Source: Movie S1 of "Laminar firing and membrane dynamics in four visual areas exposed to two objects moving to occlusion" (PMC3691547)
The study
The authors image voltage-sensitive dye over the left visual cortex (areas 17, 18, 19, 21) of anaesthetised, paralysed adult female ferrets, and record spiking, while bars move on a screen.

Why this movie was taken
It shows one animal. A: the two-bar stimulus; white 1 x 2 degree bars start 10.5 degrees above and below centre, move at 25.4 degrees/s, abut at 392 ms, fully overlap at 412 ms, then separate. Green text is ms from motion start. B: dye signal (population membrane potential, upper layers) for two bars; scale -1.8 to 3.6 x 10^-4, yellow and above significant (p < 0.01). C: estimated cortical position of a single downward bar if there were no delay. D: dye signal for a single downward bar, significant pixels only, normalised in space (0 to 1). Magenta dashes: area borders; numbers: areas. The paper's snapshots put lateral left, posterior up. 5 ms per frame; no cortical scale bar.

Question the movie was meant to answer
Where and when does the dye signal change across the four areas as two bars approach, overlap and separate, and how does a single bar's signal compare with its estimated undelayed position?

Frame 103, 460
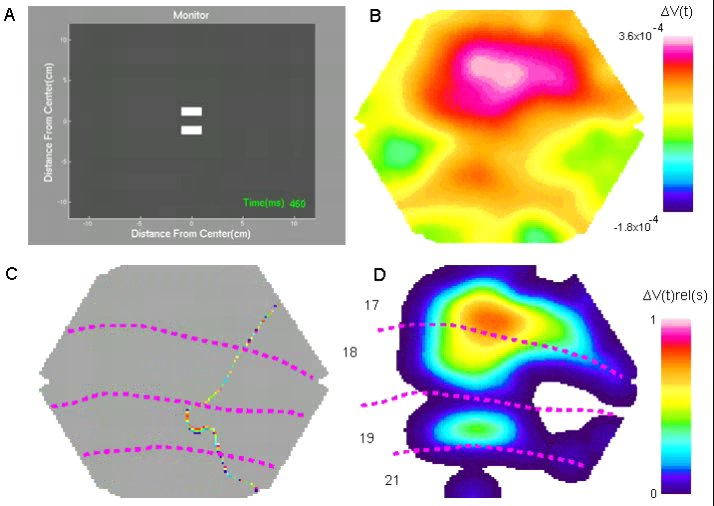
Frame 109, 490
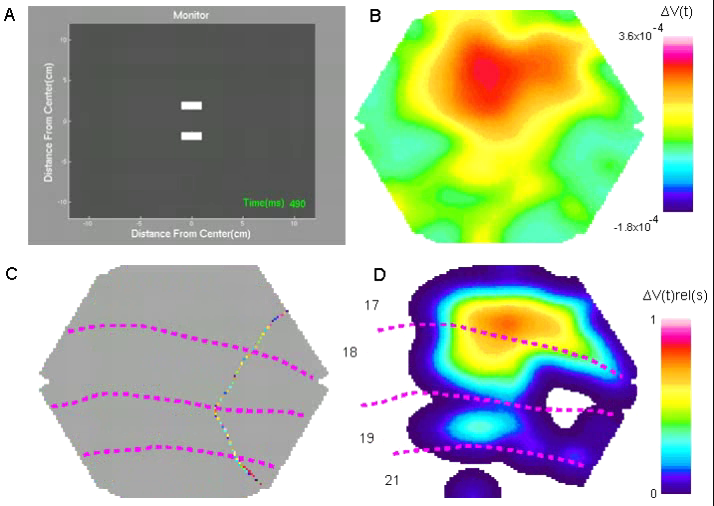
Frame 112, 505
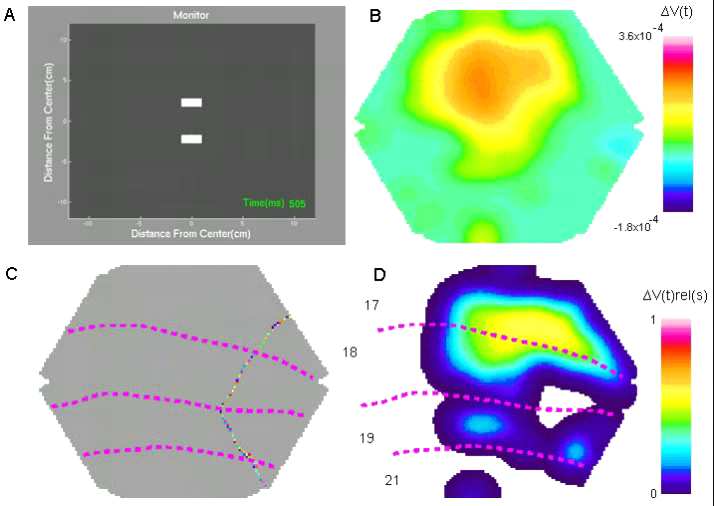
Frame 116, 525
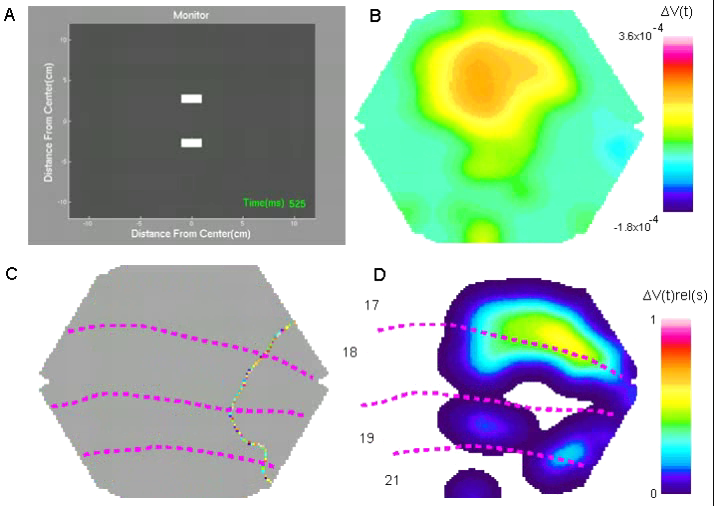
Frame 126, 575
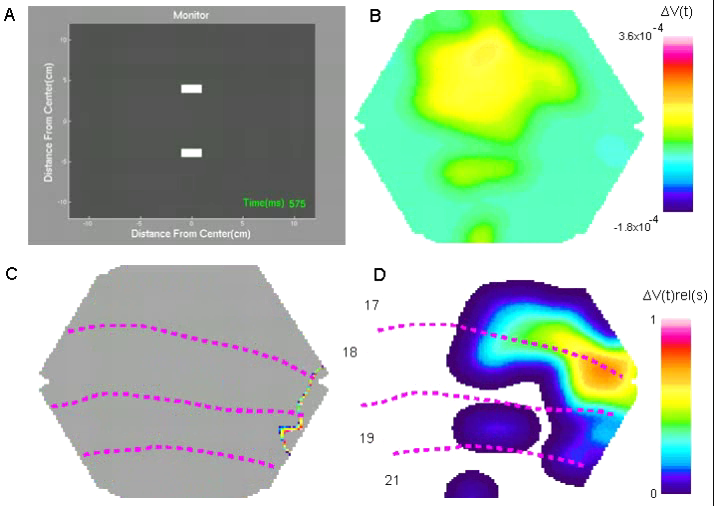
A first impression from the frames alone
Cortex crossed by the upward bar appears unresponsive to the downward bar for roughly 70-100 ms. Seen: at about 500-570 ms medial 18 reads slightly below baseline with two bars, yet the single downward bar comes to its peak in the same cortex at about 560-600 ms. The downward bar is on the same path in both conditions. Two-bar activity along this border returns only at about 630-665 ms and stays weaker on its own scale. Inference: the upward bar's passage about 250 ms earlier left adaptation, synaptic depression or inhibition, or interaction at occlusion suppressed the downward bar. Scales differ, so only the sign and timing contrast is safe.

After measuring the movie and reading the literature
Second bar's cortical response weakened after first bar
In the one ferret shown, cortex recently crossed by one moving bar shows almost no net voltage rise for about 75 ms while a bar moving the other way would normally excite it; the source paper already reports weakened responses to the second bar and suggests delayed inhibition left by the first.

When two bars cross the ferret's view in opposite directions, each later travels over cortex that the other has just activated. The first reader noticed that medial cortex, already crossed by the upward bar, seems silent when the downward bar should arrive. The cause cannot be tested here: the paper has no varied delays, no non-overlapping paths and no conductances.

The observation holds in the one animal shown. At the medial 17/18 border the two-bar dye signal falls from about 3.5 to below 0.25 (x10^-4) between 495 and 625 ms, while the single downward bar passes half its peak at 550 ms and peaks at 595 ms. In 13 of 13 medial regions the two overlap for at least 40 ms, in 12 of 13 for at least 50 ms; these are neighbouring patches of one recording. 'Below baseline' is marginal and the display looks clipped near zero.

Figure 2 removes the worry about scales and shows what the movie omits. After the upward bar alone, medial cortex is strongly negative at 550 and 650 ms; after the downward bar alone it is positive; with two bars it lies between. A response may therefore be riding on a trailing trough, so 'unresponsive' is not shown. This is an inference by eye from one animal.

Group data both support and limit it. Mean spiking to the second bar is reduced at 4 of 4 off-centre sites. Yet mean two-bar dye signals never approach zero, the first bar's signal alone is not clearly negative at 550 ms, and the two-bar signal is below the linear sum at 5 of 5 17/18 sites from about 430 to 560 ms. Simple cancellation is thus not the average account, and interaction near occlusion remains a serious rival (about 22%, against 60% for trailing inhibition). Figure 3's lateral and medial labels also disagree with Table 1 and the movie.

In Movie S3 (three animals) a small excitation appears at the far medial edge at about 550-620 ms, arguing against full silence; neither other movie has a single-bar control.

The paper reports the main point. Its abstract describes delayed, prolonged inhibition in response to the second bar, its Results stress the incomplete spiking recovery, and its Discussion proposes delayed inhibition or after-hyperpolarisation. A related study finds inhibition matching excitation after about 125 ms for single bars.

Verdict: real, already published in the source. What remains is finer timing in one animal.

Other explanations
1. Interaction as the bars converge and occlude (short-range horizontal inhibition). For: the sublinear dye loss at 430-560 ms is at all 5 17/18 sites and the 370-500 ms decrease is widespread. Against: an undershoot follows the upward bar with no occlusion; the authors argue that the decrease began behind the bars before occlusion and that the derivative rebounded. About 22% as main cause; likely contributes to the early trough.
2. Synaptic depression or adaptation without hyperpolarisation. For: spiking is reduced. Against: does not by itself give a negative signal after one bar. About 13%; not separable here.
3. Display or processing artefact (panel scales, clipping, filtering). Against: one-scale Figure 2 and separately recorded spikes agree. About 3%; it may nevertheless exaggerate how flat the signal looks.
4. Baseline drift or heartbeat artefact. Blank subtraction and ECG locking, and troughs that follow the bar's path, make this about 2%.

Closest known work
PMC3691547 (source, opened and read): nearest; same animals, stimuli, effect and proposed cause. Left over: finer timing and near-zero dye signal in one animal's medial area 18, itself visible in Figure 2.
PMC5360108 (passages opened): ferret single moving bars; net excitation followed about 125 ms later by equal net inhibition in the same territory. Same trailing inhibition; no second bar.
PMC2742661 (Harvey 2009, single bars): attempted, not available.
PMC5081194 (search opening only, not opened): suppression in early visual cortex during apparent motion; different paradigm.

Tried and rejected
An amplitude ratio between panels B and D: rejected because D is spatially normalised. A check of D's per-frame maximum failed because magenta border dashes match the colour bar. A numeric sum of Figure 2 maps: no figure files were found in the sandbox (a check gave no output; a check lists only the movies), so the sum is by eye. The first Movie S3 count missed the far medial edge and found no increase; a wider crop found it. My earlier reading that linear cancellation explains most of the effect was narrowed to one animal after reading the Figure 3 means. Searches on forward suppression and moving stimuli gave no closer match.

